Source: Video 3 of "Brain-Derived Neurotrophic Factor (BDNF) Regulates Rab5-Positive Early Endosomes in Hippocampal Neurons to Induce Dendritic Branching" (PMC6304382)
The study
The authors treat cultured embryonic rat hippocampal neurons with the growth factor BDNF and examine Rab5, a small GTPase of early endosomes: its distribution, movement, activity and protein level.

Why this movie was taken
It follows individual Rab5-labelled vesicles after photobleaching. A living neuron expressing EGFP-Rab5 was stimulated with BDNF, and a FRAP assay was performed in the cell body. The single panel shows part of the cell body and a primary dendrite by confocal microscopy. EGFP-Rab5 is shown dark on a white background, with the display deliberately oversaturated so that vesicles can be seen; EGFP-Rab5 can be cytosolic as well as vesicular. This is the same recording as Video 2, with coloured tracks added by the authors; each colour is a different vesicle, not another fluorescent marker. The methods give 7.3 s between post-bleach images for 300 s, but the interval for this file is not stated. No clock or scale bar is visible in the first and last frames.

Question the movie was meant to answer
After the bleach, do Rab5-labelled vesicles in the dendrite and cell body move, and if so along what paths and in which direction?

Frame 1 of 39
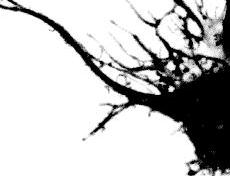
This hippocampal neuron carries EGFP-Rab5, a reporter for the GTPase that organises early endosomes. In other cells, GTP-bound Rab5 sits on endosome membranes and recruits effectors for tethering and fusion, while GDP-bound Rab5 is extracted by GDI into the cytosol. BDNF activates TrkB, which is internalised partly into Rab5-positive endosomes that can keep signalling. Motors carry such endosomes along microtubules; because dendritic microtubules have mixed polarity, dynein or kinesin could in principle move them either toward or away from the soma.

At this moment the EGFP-Rab5 pool appears intact, so the cell is probably still unbleached. The cell body is almost uniformly saturated, and the signal continues without a break into the thick, tapering primary dendrite, its side branch and the fine protrusions around the soma. Rab5 is therefore present throughout these compartments, but the oversaturated display merges cytosolic and vesicular protein, and no single endosome can be followed. The few pale specks within the soma are too faint to identify as organelles.

Bleaching the cell body should remove that local background. Recovery could then come from diffusing cytosolic Rab5, exchange on membranes, or arriving labelled vesicles; following individual vesicles will isolate the last route.

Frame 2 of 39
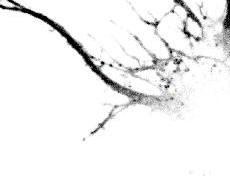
The bleach has now destroyed EGFP fluorescence in the cell body, which goes from saturated to nearly blank. This confirms that the first frame was pre-bleach. The Rab5 protein is presumably still there, only dark, so the soma has become a sink for unbleached molecules.

The distal primary dendrite keeps its strong EGFP-Rab5 signal, which fades progressively toward the soma. That gradient probably reflects soluble Rab5 mixing across the boundary, with fluorescent molecules diffusing in and bleached ones diffusing out, although stray bleaching at the edge could also produce it. The side branch and fine perisomatic protrusions have dimmed too, as expected if they were partly bleached or share cytosol with the soma.

With the diffuse pool reduced, compact Rab5 puncta stand out along the thin processes and at the dendrite's base. They are probably early endosomes, or clusters of them, that kept their fluorescence. One post-bleach image cannot show whether they move or in which direction.

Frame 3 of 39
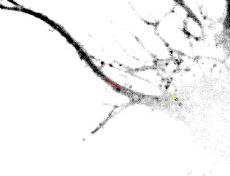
Soluble EGFP-Rab5 is probably draining from the dendrite into the bleached soma. The soma, almost blank before, now carries a faint, fine speckle, strongest beside the dendrite's base, while the proximal shaft has become paler and patchier. Unbleached molecules entering in diffuse form would do this. The thin processes fade too, probably because they share cytosol with the bleached soma; imaging light is a weak explanation, since the frames before the bleach in the unlabelled version (Video 2) fade by only a few per cent.

As that background thins, a compact Rab5 spot stands out in the proximal dendrite, probably an endosome or a cluster. It sits at the somaward end of the authors' first long track, which lies along the shaft, as expected for motor-driven travel on microtubules, but one interval is too little to establish its direction. A second, very short track marks a punctum at the dendrite–soma junction, which has shifted slightly at most.

The round spots on the fine process beside the dendrite hold position and intensity, so their Rab5 is retained locally. They could be tethered endosomes, or varicosities of that process, which my previous note did not consider.

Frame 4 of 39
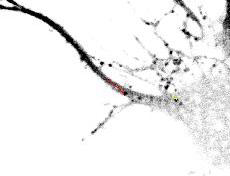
The tracked Rab5 endosome in the proximal dendrite is travelling toward the cell body, settling the direction left open earlier. Its dark spot has advanced along the shaft by roughly one shaft width to just short of the side-branch base, and its track lengthens behind it. Two successive steps the same way along the dendrite's axis suggest motor-driven transport rather than random diffusion. Dynein is a likely motor: in non-neuronal cells it drives most long inward runs of Rab5 endosomes (PMC3167862). Kinesin-1 is an alternative, because stable dendritic microtubules mostly point their minus ends outward, which biases that motor toward the soma (PMC5746200). This movie cannot identify which acts.

The punctum at the dendrite–soma junction barely moves, as does its close neighbour, so they may be tethered or paused. Two more compact spots now stand out near the side-branch base, but their origin is unclear.

Meanwhile the soma refills with fine, diffuse speckle that spreads well beyond the dendrite's base. The unlabelled version shows the proximal shaft paling over the same interval; it looks darker here only because this frame is rendered with more contrast. Because the somatic signal spreads without a matching influx of discrete puncta, early recovery is probably mostly soluble EGFP-Rab5 diffusing in, with endosome transport a slower, separate contribution.

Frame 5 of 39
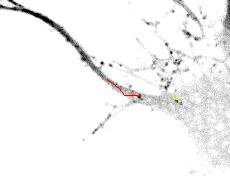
The Rab5 endosome followed in the proximal dendrite appears to keep travelling toward the cell body. Its track lengthens by a little over one shaft width, bending with the dendrite past the side-branch base, and the position it held is now empty. A third step in the same direction strengthens the case for sustained microtubule transport. The new endpoint, however, lies almost exactly where another compact spot sat one frame earlier, and only one spot is visible there now. The two endosomes may overlap or have met, or the earlier spot may have left; fusion cannot be established at this resolution.

The punctum at the dendrite–soma junction stays put, so neighbouring endosomes differ in mobility. The distal shaft pales and puncta emerge within it, while the soma's diffuse Rab5 keeps rising, by roughly 40% of its low starting level in the unlabelled version (Video 2). Loss in the dendrite paired with gain in the soma fits continued drainage of soluble Rab5 down its gradient. The fine processes and a separate neurite probably dim for the same reason; their drop looks exaggerated here because the preceding frame was rendered darker. Imaging light explains little of it, since the cell barely faded before the bleach.

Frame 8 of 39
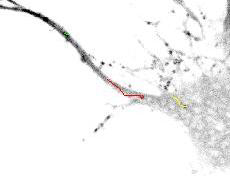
A Rab5 endosome at the dendrite–soma junction is now moving into the cell body. Its dark spot and lengthening track advance inward in small steps, so it was slow or briefly paused rather than fixed in place. The steps are several times shorter than those of the dendritic endosome, perhaps because it moves in short runs through a less aligned microtubule array. It first reaches the position of its close neighbour, where a single darker spot is seen, and then moves on as one spot. The two may have met, or the neighbour may have left, and fusion cannot be shown.

The dendritic endosome's track stops lengthening just past the side-branch base. In the unlabelled version (Video 2) a compact spot holds at that place throughout, hidden here by the track, while a second spot appears farther toward the soma for one frame. Most simply, the tracked endosome has paused and another passes ahead. Since an endosome already sat at the pause site before it arrived, it could instead have run on and left that one behind.

A third track begins on a punctum farther out in the dendrite, its direction still unknown. The soma's diffuse EGFP-Rab5 rises further, consistent with continued mixing of soluble protein.

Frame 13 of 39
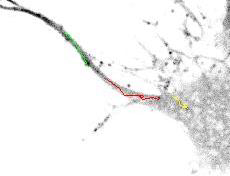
The Rab5 endosomes move toward the cell body in bursts separated by pauses. The dendritic endosome first holds near the side-branch base, where the unlabelled version (Video 2) shows a compact spot throughout the pause. Its track then resumes for two steps and reaches the dendrite's entrance to the soma, where a spot is visible again in this frame.

The outer track also heads somaward, but it probably joins two vesicles. After a short step it crosses several shaft widths in one interval and ends on a dense Rab5 spot that was already there and already creeping toward the soma before the track arrived. A spot also remains near the track's origin. The long jump is therefore best not read as one fast run; the reliable movement is the slow, continuous creep of the dense vesicle. Slow creep alongside faster runs could reflect motors, probably dynein, engaging microtubules intermittently or meeting obstacles, but the movie cannot separate these causes.

The endosome inside the soma now jitters with almost no net advance, suggesting local confinement or tethering after its inward movement. The soma's diffuse Rab5 rises by about another third, without a visible influx of puncta, so soluble exchange continues and vesicle arrival still appears minor.

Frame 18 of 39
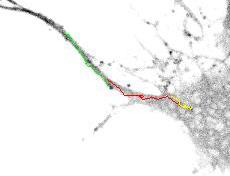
The endosome that began in the proximal dendrite has probably now entered the cell body. Its track leaves the pause site, crosses the junction in two quick steps, then stalls beside the route taken earlier by the somatic endosome. No clear spot marks the crossing itself, even in the unlabelled version (Video 2), but a faint punctum just above the local noise appears at the track's end and stays there. The arrival is therefore likely rather than directly seen. Both endosomes may have used the same microtubule bundle and slowed where the array becomes less aligned.

The vesicle at the tip of the outer track repeats the run-and-pause pattern: it creeps, covers about half of the interval's distance in one step, then creeps again toward the side-branch base. Its dense spot stays at the track's tip, which makes this the clearest evidence of directed somaward transport so far. The bulge where it had rested is no longer dense, so this really is the vesicle that sat there moving on. A separate spot still marks the outer track's origin.

The somatic endosome jitters with a slight further advance. Diffuse somatic Rab5 still rises, by about a tenth, too smoothly to come from these few arrivals.

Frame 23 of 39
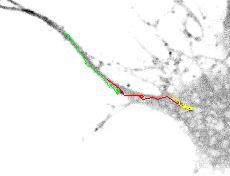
The outer Rab5 endosome has slowed from runs to a crawl on the approach to the side-branch base. Its dense spot advances about a shaft width or two toward the cell body, mostly in the first two intervals, then jitters almost in place with only a slight further gain. It is still short of the place where the first dendritic endosome paused, so this slowing needs no obstacle shared by the two. The small back-and-forth steps fit weakly engaged or opposing motors, or tracking error.

The endosome inside the soma keeps wobbling around one spot, thickening its track with little inward progress, which strengthens the case for confinement. The other dendritic endosome's track shows no clear further advance, though the two overlap; a faint punctum persists at its end. Diffuse somatic Rab5 now rises only slightly, so net soluble exchange is slowing as the difference between dendrite and soma shrinks.

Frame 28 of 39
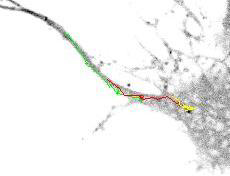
The outer Rab5 endosome has escaped its crawl and resumed its run toward the cell body. Its dense spot has left the old pause site, and its track lengthens by several spot widths past the side-branch base, mostly in the first two intervals, before nearly stopping. It halts beside the kink where the first dendritic endosome held, within about a spot width in the unlabelled version (Video 2). That place was empty of any clear spot before it arrived, so a permanently docked organelle cannot explain the coincidence. Two vesicles stopping here suggests a local obstacle or a rearrangement of microtubules where the dendrite widens into the soma, though this remains a guess.

In the soma, a compact Rab5 spot emerges at the edge of the confined endosome's track and persists for three frames. It is the confined endosome itself, which shifts sideways by about its own width from under the drawn track; in the unlabelled version it is the only strong spot there and can be followed throughout. Another punctum sharpens in the distal dendrite, its direction unknown. Diffuse somatic Rab5 creeps up only slightly.

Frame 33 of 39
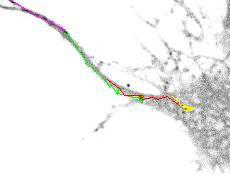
A fourth Rab5 endosome is running toward the cell body from farther out than any before it. Its track enters along one of the two thin branches that join distally, passes into the main shaft, and takes longer steps over three intervals before slowing to a creep, with a dark spot at its tip. It slows where the outer track began, so both lie along the same stretch of dendrite. Somaward travel over this distance again suggests motors on microtubules, probably dynein. On the way it passes the punctum I saw sharpen distally and other faint puncta, which appear to stay where they were, so mobile and stationary endosomes share this shaft.

The outer endosome only jitters near its pause site, so nearby vesicles are paused while this one runs. In the soma, the confined endosome drifts back toward the dendrite by about two spot widths and becomes fainter at the edge of its drawn track. This reverse movement shows that it is not locked onto an inward path; it fits weak tethering, opposing motors or local wobbling. Diffuse somatic Rab5 is steady, so vesicle delivery still adds little visible signal.

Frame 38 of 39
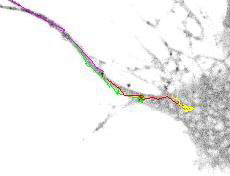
The fourth Rab5 endosome has resumed its run toward the cell body, so its slowing was temporary. Its dark spot creeps forward, speeds up over the next two intervals, with the longest step covering about two-fifths of the distance, then advances in two shorter steps. It ends, still visible at the track's tip, just short of where the first dendritic endosome's track began. The drawn track lags behind the spot mid-run and then catches up in one jump, but the spot itself is visible in every frame, so it is the same vesicle throughout. Because isolated puncta beside the shaft hold position, drift cannot explain the advance.

This vesicle follows much of the outer endosome's route, which suggests a shared microtubule path, with dynein still the probable motor. The outer endosome stays near its pause site and the confined somatic endosome stays faint at the edge of its track, so run or pause is decided vesicle by vesicle. The drawn tracks all lead somaward, but four chosen tracks, without an unstimulated comparison in this recording, cannot show that BDNF causes it. Diffuse somatic Rab5 remains almost steady, so these deliveries are still too small to detect in bulk recovery.

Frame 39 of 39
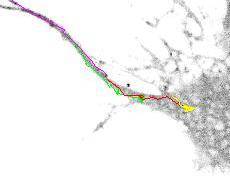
The fourth Rab5 endosome is still edging toward the cell body: its spot and track tip advance by about one spot width along the shaft, almost to where the first dendritic endosome's track began. This small step fits the slow end of a run, though one interval cannot tell a new pause from brief slowing. The outer endosome stays near its pause site with only a small wobble, and the confined somatic endosome is now too faint to place securely. Diffuse somatic Rab5 is unchanged.

The recording therefore ends with two tracks in the soma and two vesicles still in the dendrite. The fourth vesicle and the dense outer one are followed somaward by their own spots over long distances, and the junction endosome moved inward before drifting partly back. The first endosome's entry into the soma rests mainly on the authors' track. Other puncta in the distal dendrite stayed nearly in place throughout, so movement is a property of some endosomes, not all. Shared routes suggest common microtubule tracks, probably with dynein, but neither is seen directly. Most of the visible somatic recovery came early and diffusely, probably from soluble Rab5. Vesicle delivery is probably real but small, and its dependence on BDNF needs an unstimulated comparison.

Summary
Rab5 cycles between cytosol and early endosomes, and motors move those endosomes along microtubules. Times below assume the 7.3 s interval from the methods applies, counted from frame 2. Hidden spots were checked in the authors' unlabelled version of this recording (Video 2).

The neuron begins with EGFP-Rab5 filling the soma and dendrite (frame 1). Bleaching then darkens the soma (frame 2, 0 s). Diffuse signal returns there smoothly: a little over half of the final visible level by frame 8 (about 44 s), about three-quarters by frame 13 (about 80 s), then slowly toward a plateau. The dendrite pales meanwhile, probably through soluble Rab5 mixing; imaging bleaching is minor, since the cell hardly fades before the bleach.

This unmasks individual endosomes. One runs down the proximal dendrite (frames 3–5), pauses past the side-branch base, and reaches the soma entrance by frame 13; its track enters the soma by frame 18 (about 117 s). Another moves from the junction a short way into the soma, jitters, then drifts partly back. A dense vesicle farther out creeps, runs and pauses until it passes the side-branch base (by frame 26, about 175 s), where it stays to the end. A fourth enters from a distal branch at about frame 29 (197 s), speeds and slows, and is still in the dendrite at frame 39 (about 270 s).

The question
Yes: the tracked Rab5 vesicles move, and their tracks lead toward the cell body. In the dendrite they follow its axis, including its bends, in fast runs separated by creeping and pauses. In the soma the advance is short and is followed by jitter and partial return.

Path and direction are clearest for the fourth vesicle (frames 29–39), seen in every frame, and for the dense outer vesicle (frames 5–26). The outer track's first long jump (frames 9–10) lands on that vesicle, which was already there and moving, so the track probably joins two vesicles. The first vesicle's identity is uncertain at its pause, and its entry into the soma is supported only by a faint punctum at the track's end.

The answer is partial for the whole population. The authors marked retrograde vesicles only, several distal puncta stay almost in place, and in other cultured hippocampal neurons Rab5 endosomes move both ways in dendrites (PMC2724476). This movie cannot attribute the movement to BDNF. The paper's unstimulated recording (Video 4) also refills diffusely, more dimly, but one cell per condition with saturated pre-bleach display is not a fair measure.

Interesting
1. Two dendritic endosomes pause within about a spot width of each other, just past the side-branch base, with no clear resident spot between the two visits. Rearranged microtubules or an organelle may obstruct motors there. Confidence is moderate that the place is shared and low on the cause, since only two vesicles are involved. Map many pauses at branch points alongside microtubule plus-end and ER or mitochondrial labels.

2. Movement is vesicle by vesicle: the fourth endosome runs through a shaft where other puncta stay still. The stationary ones may lack active motors or be tethered. This difference is secure, its cause a guess. Somaward runs could use dynein, or kinesin-1 on stable minus-end-out microtubules (PMC5746200). Label motors or adaptors, then inhibit dynein and kinesin-1 separately.

3. Rab5 spots on the fine processes stay in place but fade by half or more, while one isolated spot beside the dendrite roughly doubles in contrast. Rab5 may leave some structures and accumulate on others, although focus or local background could explain this. Confidence is low. Bleach single spots, compare wild-type with GTP-locked Rab5, and add a membrane label.

